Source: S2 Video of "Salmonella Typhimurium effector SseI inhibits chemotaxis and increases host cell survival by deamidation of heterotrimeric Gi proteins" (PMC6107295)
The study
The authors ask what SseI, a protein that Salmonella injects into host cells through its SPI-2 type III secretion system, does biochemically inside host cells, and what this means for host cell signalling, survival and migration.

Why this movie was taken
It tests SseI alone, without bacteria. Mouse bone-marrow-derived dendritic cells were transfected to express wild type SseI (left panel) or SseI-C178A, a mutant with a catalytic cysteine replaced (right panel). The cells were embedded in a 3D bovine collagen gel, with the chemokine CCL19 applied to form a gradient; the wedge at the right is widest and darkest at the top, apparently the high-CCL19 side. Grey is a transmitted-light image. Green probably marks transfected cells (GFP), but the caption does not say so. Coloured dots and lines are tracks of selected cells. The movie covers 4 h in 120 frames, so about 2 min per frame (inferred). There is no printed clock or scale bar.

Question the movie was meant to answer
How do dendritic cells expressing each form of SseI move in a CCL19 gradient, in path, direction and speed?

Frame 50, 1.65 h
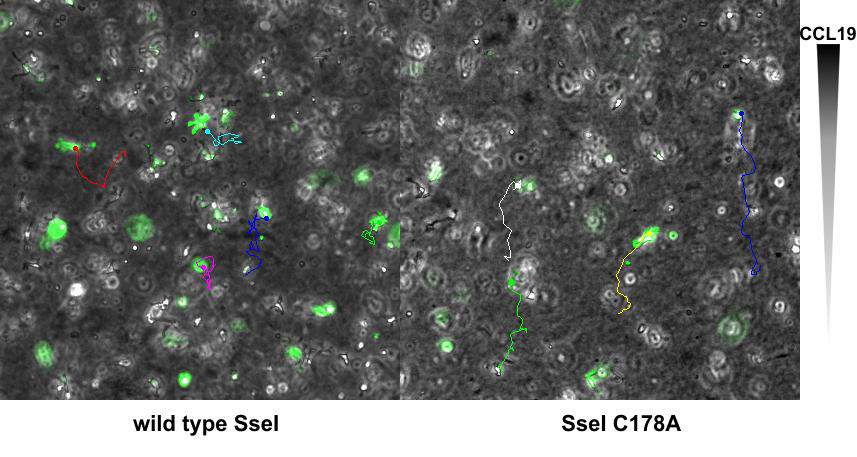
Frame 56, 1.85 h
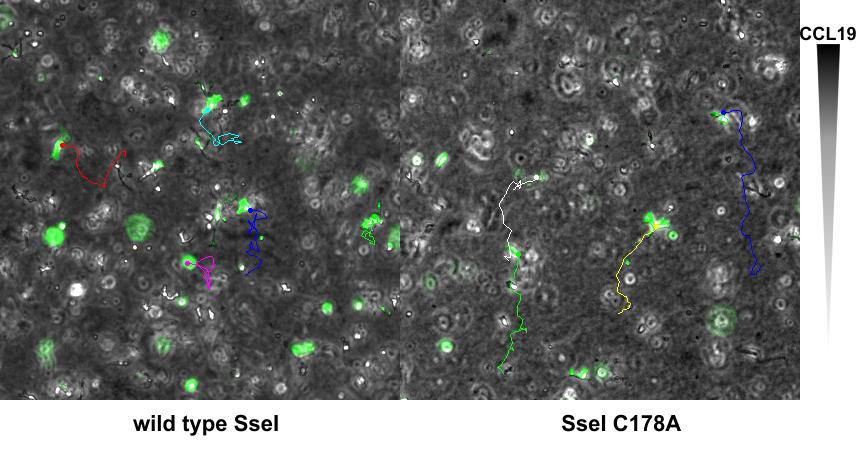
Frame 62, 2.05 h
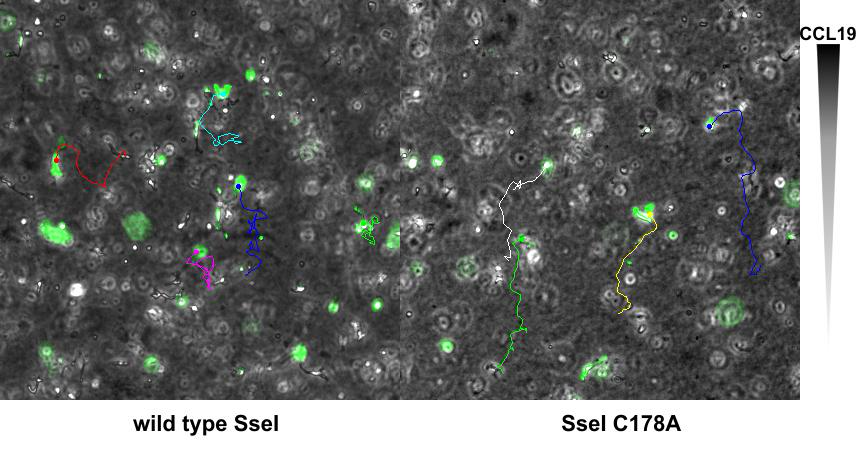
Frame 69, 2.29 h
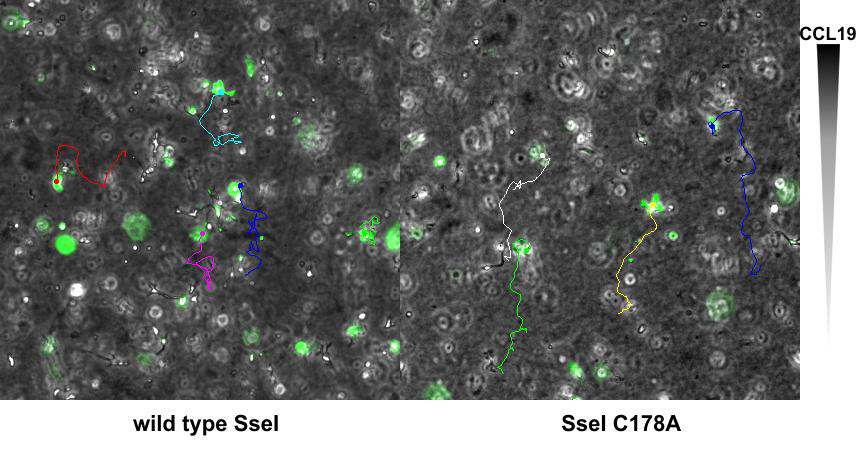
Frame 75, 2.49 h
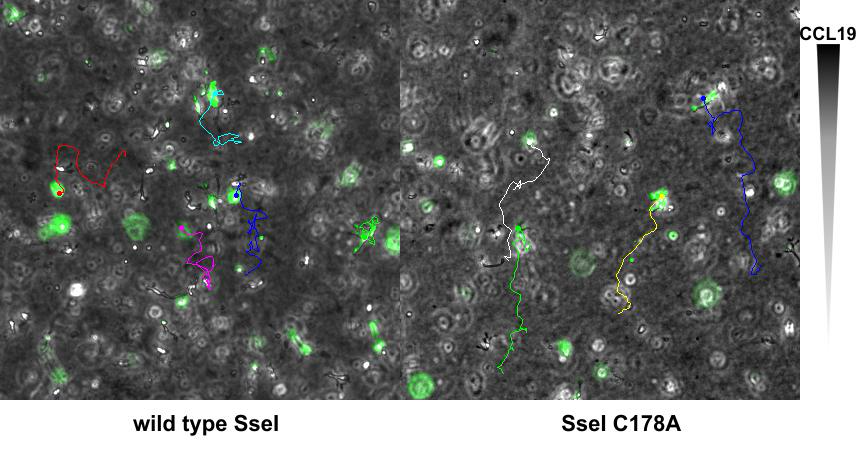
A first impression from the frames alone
One C178A cell retraces another's bent route, including its sideways detour, more than an hour later. Seen: the first mutant climbs, swings sideways mid-field and then climbs again. The lower mutant reaches the same turn after about 3.3 h, makes the same detour and bends up at the same place. Two independent chemotactic paths should share a direction, but not a kink. Inference: the first cell may have widened a collagen channel, left membrane or a chemokine sink behind, or both may use a pre-existing gap. This would make directional persistence partly a property of the matrix, so the tracked mutants may not be fully independent samples.

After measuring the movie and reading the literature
Second immune cell retraces a first's crooked detour
In a collagen gel, one dendritic cell climbing towards an attractant followed the same two-bend detour that another cell had taken one and a half to two hours earlier, to within a fraction of a cell width; why is untested, and it is a single pair.

The cause cannot be tested in this movie: neither collagen nor depth was imaged. What can be tested is whether the second cell really repeats the first one's route, and it does, in one pair.

Two dendritic cells expressing inactive SseI climb towards CCL19. The first pauses mid-field, swings right, rises and swings back left. The second, which started lower, reaches the same corner at about 3.4 h and makes the same two bends. Over 80 px its track lies on average 1.9 px from the first, never more than 4 px, about 3 um over 130 um on an inferred scale. The lag falls from 1.9 to 1.45 h. GFP measured without the drawn dots agrees (2.2 px), and nothing drifts. Below the corner the second cell took its own line, up to 20 px away.

This is 1 of 12 ordered pairs of tracked mutants and 0 of 20 of wild type, but no other tracked pair in the movie ever came within 4 px. Nothing can therefore be said about wild type, or about SseI. Luck is unlikely but not excluded: matches this tight arise in 0.2-0.3% of placements, while a looser run of shared path arises in 5-6% of forced crossings, and the pair was noticed afterwards.

The simplest account is a shared easy passage. The first cell stalled beneath a static dark object before going round it, and amoeboid dendritic cells are reported to choose the path of least resistance. Two unlabelled cells speak against a simple obstacle: one passed inside the bend beforehand and another crossed directly afterwards. They may have been at other depths.

Trail-making remains possible. A third, unlabelled cell followed the first cell's left limb within 3 px for about 25 px. Yet the second cell ignored that limb, another crossed the route without turning, gel texture beside the route shows no clear passage-specific change, and across six panels cells do not follow earlier paths more than shuffled ones do (2 long runs against about 3.3). That last test breaks tracks and missed the known pair at full length, so rare events stay possible.

The paper plots tracks from a common origin, which hides shared routes (Fig 5E), and does not discuss them in the passages read. Tracks from one field may not always be independent, but one pair does not show that the chemotaxis result is affected. Reflection imaging of collagen with depth, before and after a first passage, would separate a pre-existing gap from a trail.

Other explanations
1. The first cell left a usable trail (widened channel, membrane or depleted chemokine). About 25%. For: green follows only after white; a third, unlabelled cell also follows a limb of white's path, within 0-2.8 px for about 25 px. Against: green itself ignored that limb, and another unlabelled cell crossed the route without turning; no general excess of retracing in six panels (2 runs of 40 px or more against about 3.3 expected). Gel texture 2.5-7 px from the route correlated 0.91 between two times before passage and 0.81-0.82 after; flanking gel gave 0.64 and 0.71-0.80. That shows no clear passage-specific change, and transmitted light does not resolve collagen.

2. Coincidence. About 20%. For: forced crossings give 40 px or more in 5-6%; picked after the fact. Against: tight matches 0.2-0.3%.

3. Following a live leader or partner. About 5%. An unlabelled neighbour was in contact at frames 98-102 but turned left where green turned right.

4. Tracking or overlay artefact. Under 1%.

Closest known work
Nearest opened: PMC12307229 (Nat Immunol 2025). Same cell type and assay (dendritic cells, CCL19, collagen). It states that amoeboid leukocytes follow the path of least resistance through pre-existing pores, usually without permanent remodelling, and can dilate a path transiently. Left as new here: one pair in which a second cell repeats the bends of a first after 1.45-1.9 h.

PMC8416057 (opened): T cells in collagen, pore size and nuclear deformability; nothing on reuse of a path in the passages read. It cites Sadjadi et al. 2020 (PMC7732778), which I tried to open and could not. From memory it discusses T cells moving along channels in collagen; an untested lead and perhaps the true nearest precedent.

Openings only, not opened: PMC8956187 (self-made contact guidance by fibre remodelling), PMC12716403 (cancer cells building microchannel networks), PMC12998415 (engineered collagen gaps and tracks). Renkawitz 2019 seen only as a citation.

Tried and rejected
- Occupancy map of field-wide re-use: slightly above shuffled, but shuffling changes total coverage, so not interpretable.
- Automatic following test: no general excess. Higher than shuffled only in S3 R at 20 px or more (1 against 0.2) and S1 L at 40 px or more (2 against 0.8, within the shuffled range). Planted followers found 52 of 52, but these were copies of unbroken tracks.
- First before/after texture test: invalid, dominated by the drawn line; repeated with the line masked: no clear specific change.
- S3 dot tracking: near-zero confidence, so the S2+S3 rows of a check are discarded.
- Focus: equal GFP rms radius (6.72, 6.65 px) but brightness 63 against 151; does not settle depth.
- First track-colour extraction failed through compression.

